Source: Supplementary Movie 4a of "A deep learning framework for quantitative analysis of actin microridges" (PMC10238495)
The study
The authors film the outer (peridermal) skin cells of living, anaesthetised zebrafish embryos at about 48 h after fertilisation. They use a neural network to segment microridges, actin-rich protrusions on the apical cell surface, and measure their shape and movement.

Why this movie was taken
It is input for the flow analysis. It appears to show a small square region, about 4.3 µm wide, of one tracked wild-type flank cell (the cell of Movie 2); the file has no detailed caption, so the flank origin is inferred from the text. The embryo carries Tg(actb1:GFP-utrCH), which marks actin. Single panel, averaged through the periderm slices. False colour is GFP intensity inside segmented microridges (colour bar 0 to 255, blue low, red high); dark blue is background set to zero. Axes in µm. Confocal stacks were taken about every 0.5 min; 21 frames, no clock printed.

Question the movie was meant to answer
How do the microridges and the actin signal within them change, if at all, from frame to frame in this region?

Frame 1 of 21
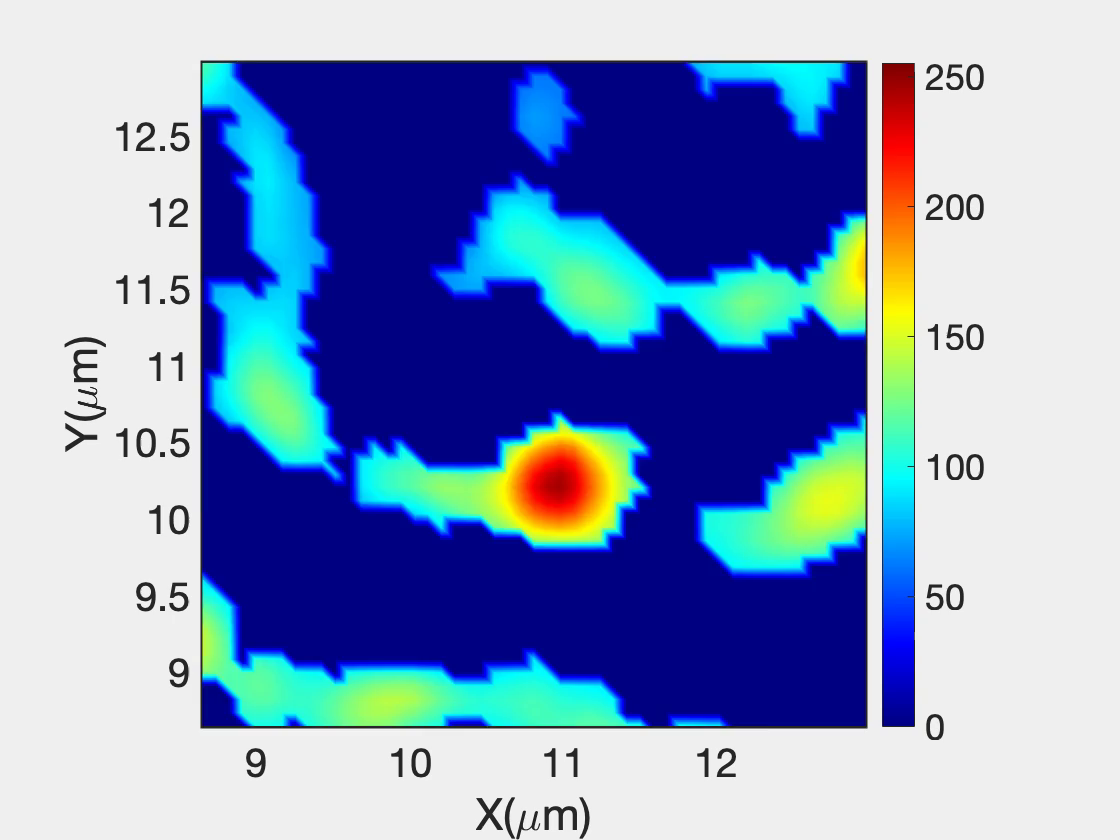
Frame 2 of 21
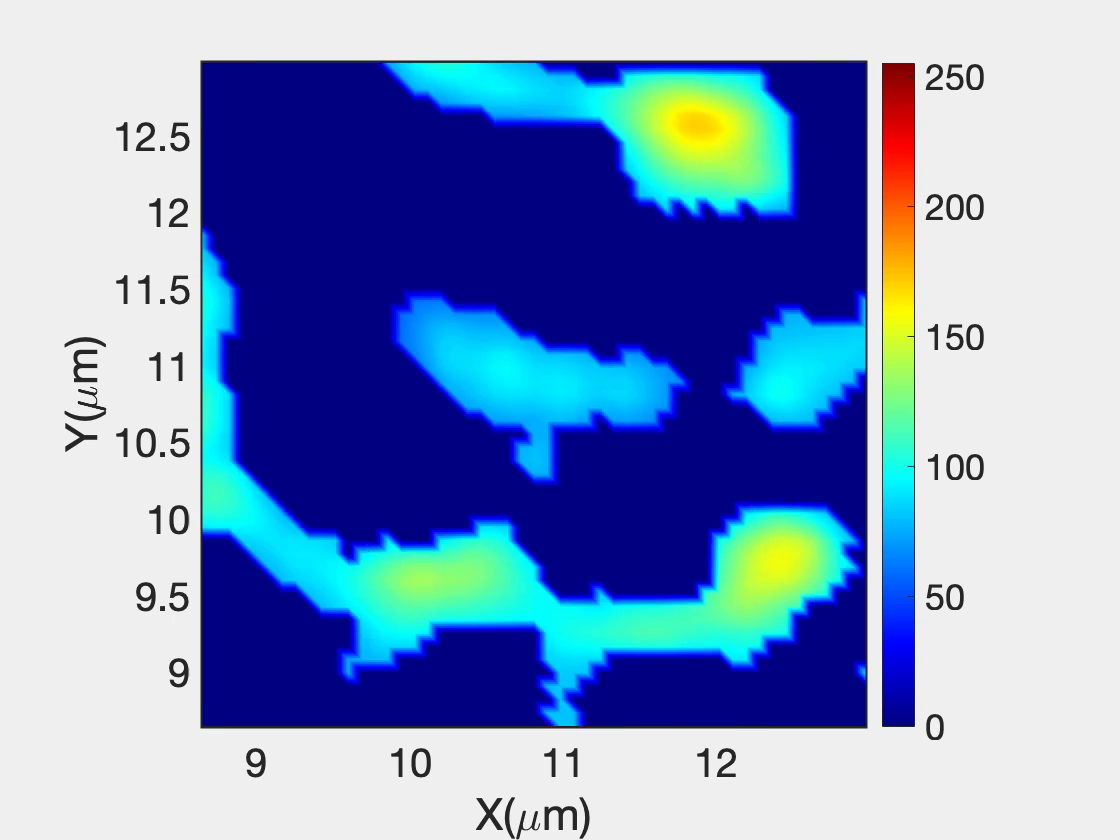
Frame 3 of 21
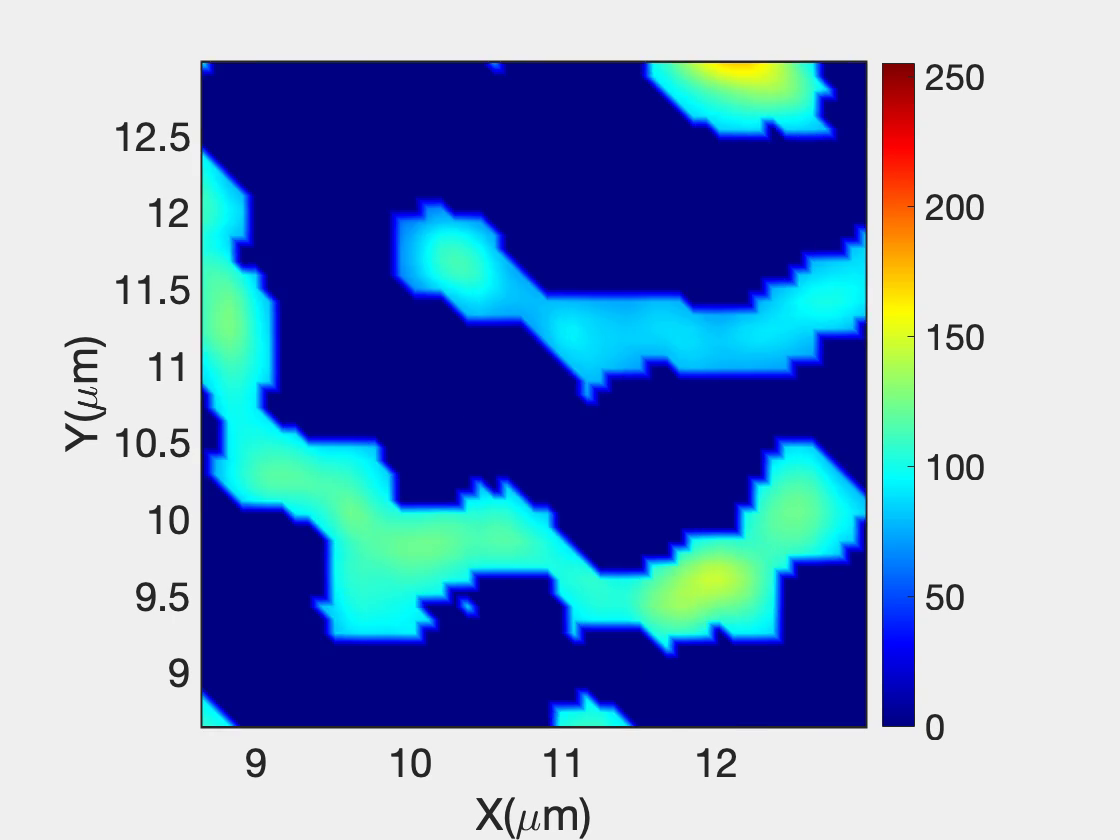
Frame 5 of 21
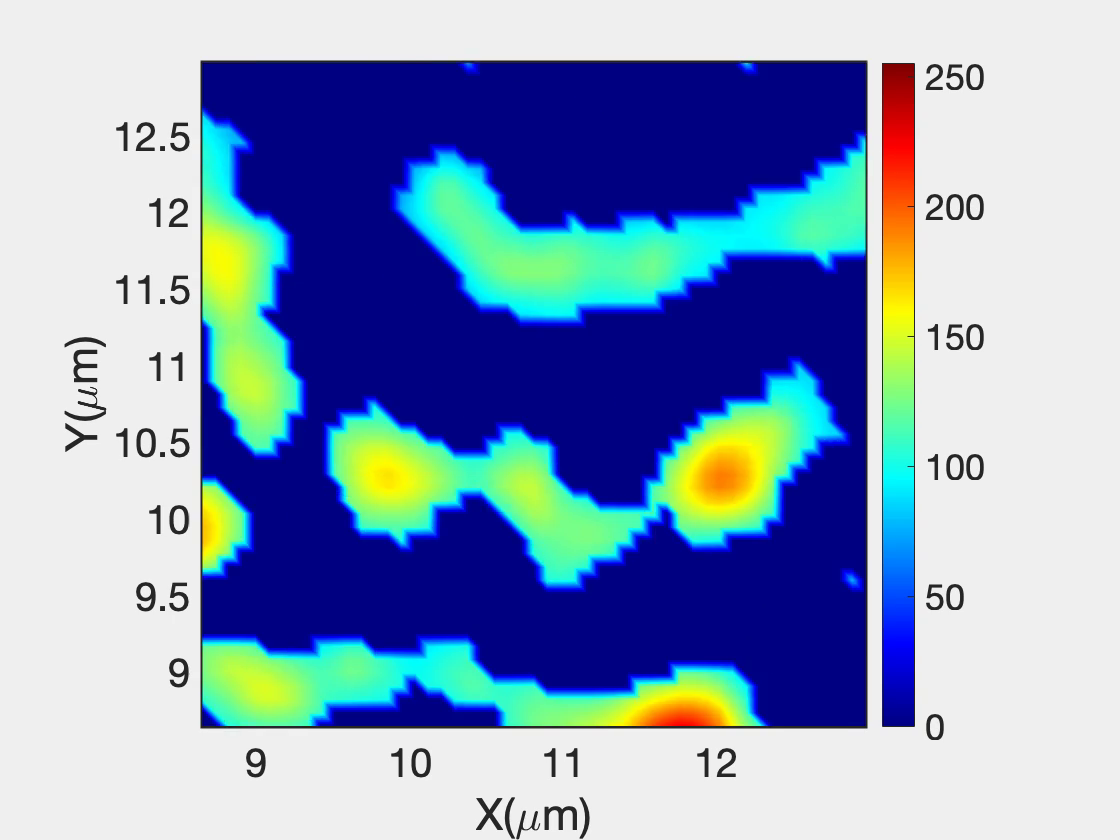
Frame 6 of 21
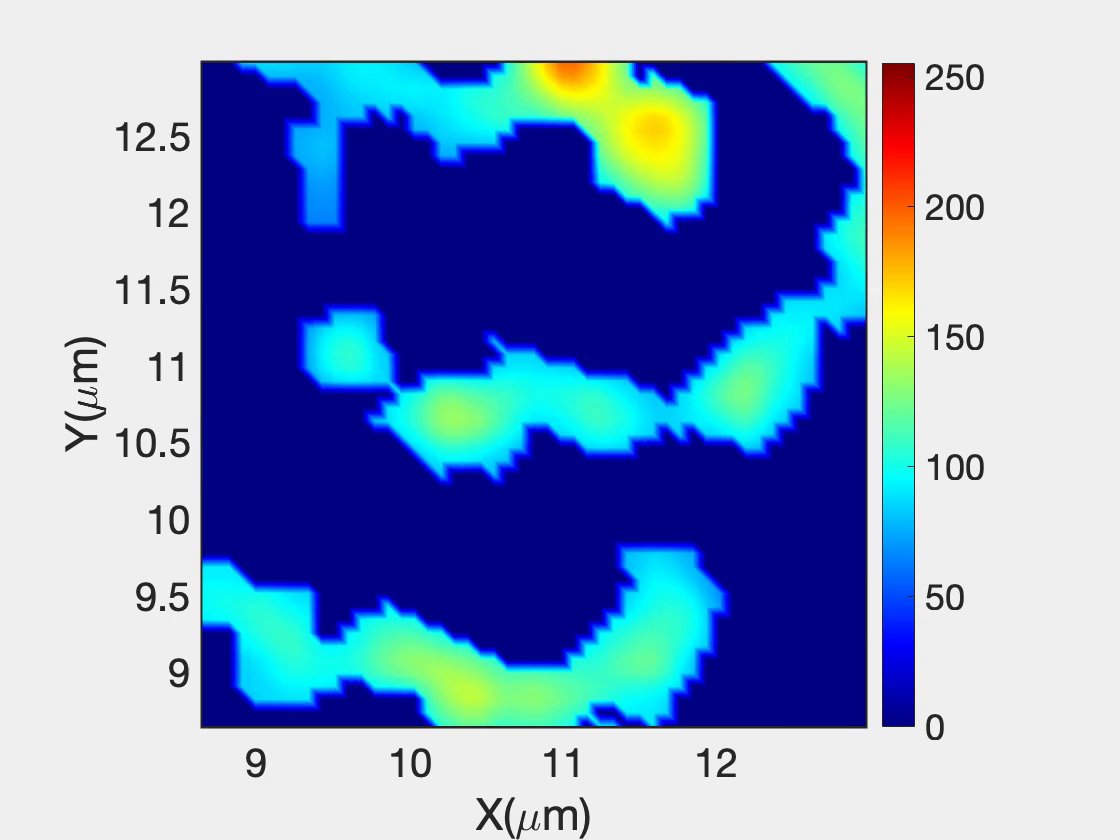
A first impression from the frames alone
Repeated sequence: a ridge segment isolates, its actin peaks, then it relinks and dims. The frames show a similar sequence at several sites. Lower ridge, if frame 21 precedes frame 1: bridged in 20 (about 140), bridge lost in 21 (about 155), still isolated and very dense in 1 (about 245), bridged again and about 135 in 2. Middle ridge: threads lost in 9 as its peak rises from about 115 to 135, peak about 205 on relinking in 10, about 150 in 12. Middle right cluster: gap in 16 (about 150), still isolated and about 200 in 17, relinked and about 175 in 18. A left segment isolated in 7 (about 165) is linked by threads and near 115 in 8. Inference: losing the link may let a segment contract or collect filaments, and relinking may release them. The notes treat these as separate fluctuations. Frame 14 is an exception: its node is isolated without being denser than in frame 11. Frame scaling and thresholding could also couple bright clusters to gaps.

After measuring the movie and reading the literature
Link loss shows no consistent actin brightening
Two actin spots in this fish-skin movie did flare as a ridge link was lost and regained, but in the two whole cells measured (268 and 1,150 counted link losses) a lost link did not, on average, go with brighter actin, and the movie's frames are out of time order.

Some decisive tests could not be run: raw unscaled stacks, a fixed threshold, shuffled-event lag curves and myosin perturbation. What follows covers two cells, with links read from the published mask.

The reader proposed that a ridge segment loses its link, its actin peaks, then it relinks and dims. Time order comes first. The movie is a fixed window of the Movie 2 cell. The best unsupervised ordering of that cell's frames is 11, 14-21, 1-10, 12, 13, exactly a text-sorted file list put back in numerical order. Movie 1, with 43 frames, shows the same fault, so 2 of 2 whole-cell movies do. Direction is inferred from file numbering. The reader's guess that 21 precedes 1 was right.

Brightness is probably rescaled in each frame, so I used the grey images divided by the cell median. Flares survive at 2 of 3 named sites. The lower cluster runs 1.59, 1.65, 2.87, 1.69 over frames 20, 21, 1, 2; the middle one 1.68, 1.38, 1.74, 2.46, 1.73 over 7-10 and 12. Their maxima have one and two links. The third site is nearly flat over 16-18. The reader's exception, frame 14, fits better once normalised.

I then tracked clusters in recovered order: 1,582 four-frame tracks in the flank cell and 6,374 in the yolk cell, overlapping. Link loss went with a 3.3% (268 events) and 2.3% (1,150 events) lower peak. Dimming after relinking was not significant in either cell. Flare frames were not enriched in gaps. Against my reading, gaps in the flank cell were somewhat commoner one frame before flares (0.47 and 0.44, against 0.38 and 0.37), and its 50 two-frame gaps peaked in their second frame; the yolk cell showed neither. Relinking brightened clusters slightly in the yolk cell but not in the adjusted flank test. An artificial 10% rise was recovered in the flank cell. Smaller rises, or rises in a bright minority, remain possible, and an intensity-dependent mask could hide them.

The best reading is two frequent, mostly uncoupled fluctuations that sometimes coincide. Contraction and release are untested as mechanisms, and the average timing does not support them.

The source paper reports mobile clusters, breaking, merging and spatial overlap with flow, not this sequence. Breaking and connecting were already shown in PMC4309568.

The useful by-product is the frame order. Movie 4b prints consecutive times on non-consecutive images, and one Movie 5 frame seems displaced. If the flow analysis used this order, some strain values come from false pairs; I did not test that.

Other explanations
1. Link loss lets a segment contract or collect actin, and relinking releases it (about 7%). For: A, B, D and the two weak Movie 2 trends. Against: average effect null or opposite in 2 of 2 cells; disc signal rises at flares. Contraction itself is untested.
2. Mask or scaling makes the gaps near bright spots (about 8% as main cause). For: Laplacian-derived training mask with binarisation, inferred scaling, site C. Against: flare frames not enriched in gaps; linked fraction follows frame brightness only weakly (r = 0.2).
3. Relinking or merging itself brightens (about 7%). For: Movie 1 +0.027 (CI 0.013 to 0.040), a check rises of +0.050 +- 0.027 and +0.015 +- 0.007, site B. Against: Movie 2 adjusted effect -0.023 (CI -0.051 to 0.005); the mask bias above predicts the same sign.
4. Focus or surface height (about 3%): not separable in averaged slices.

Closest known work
Nearest opened: PMC4309568, live GFP-UtrCH microridges that bend, merge, break and connect, with actin turnover in minutes; same link changes, but the passages read give no timing of cluster brightness. PMC10238495 (opened): same movies and clusters, spatial link to rearrangement only. PMC6704121 (opened): Arp2/3-dependent punctae and network; not this cycle. PMC4895443 and PMC7535935: abstracts only. The myosin II fission and fusion study cited as ref. 13 was not returned by my searches and not opened. Left as new for biology: nothing established. Left as new for the record: the frame-order fault, not mentioned in the passages read.

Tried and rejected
Registrations with wrong panel limits and flow tracking in shown order were discarded. Plain text sorting (1,10,11,...) was rejected: r 0.683. A strict isolation test gave small events: linked to isolated -0.027 +- 0.026 (n = 69) and -0.024 +- 0.007 (n = 558); isolated to linked +0.050 +- 0.027 (n = 67) and +0.015 +- 0.007 (n = 577), unadjusted for starting brightness; staying isolated +0.042 +- 0.042 (n = 24) and -0.004 +- 0.008 (n = 401). Brightest quarter, opening, same frame: -0.034 (CI -0.092 to 0.038) and -0.002 (CI -0.033 to 0.027); next frame: +0.010 (CI -0.065 to 0.076) and -0.026 (CI -0.050 to -0.001). Next frame, all: -0.005 (CI -0.036 to 0.028) and -0.024 (CI -0.037 to -0.010). Many effects were estimated without correction, so intervals just off zero are not taken as findings.

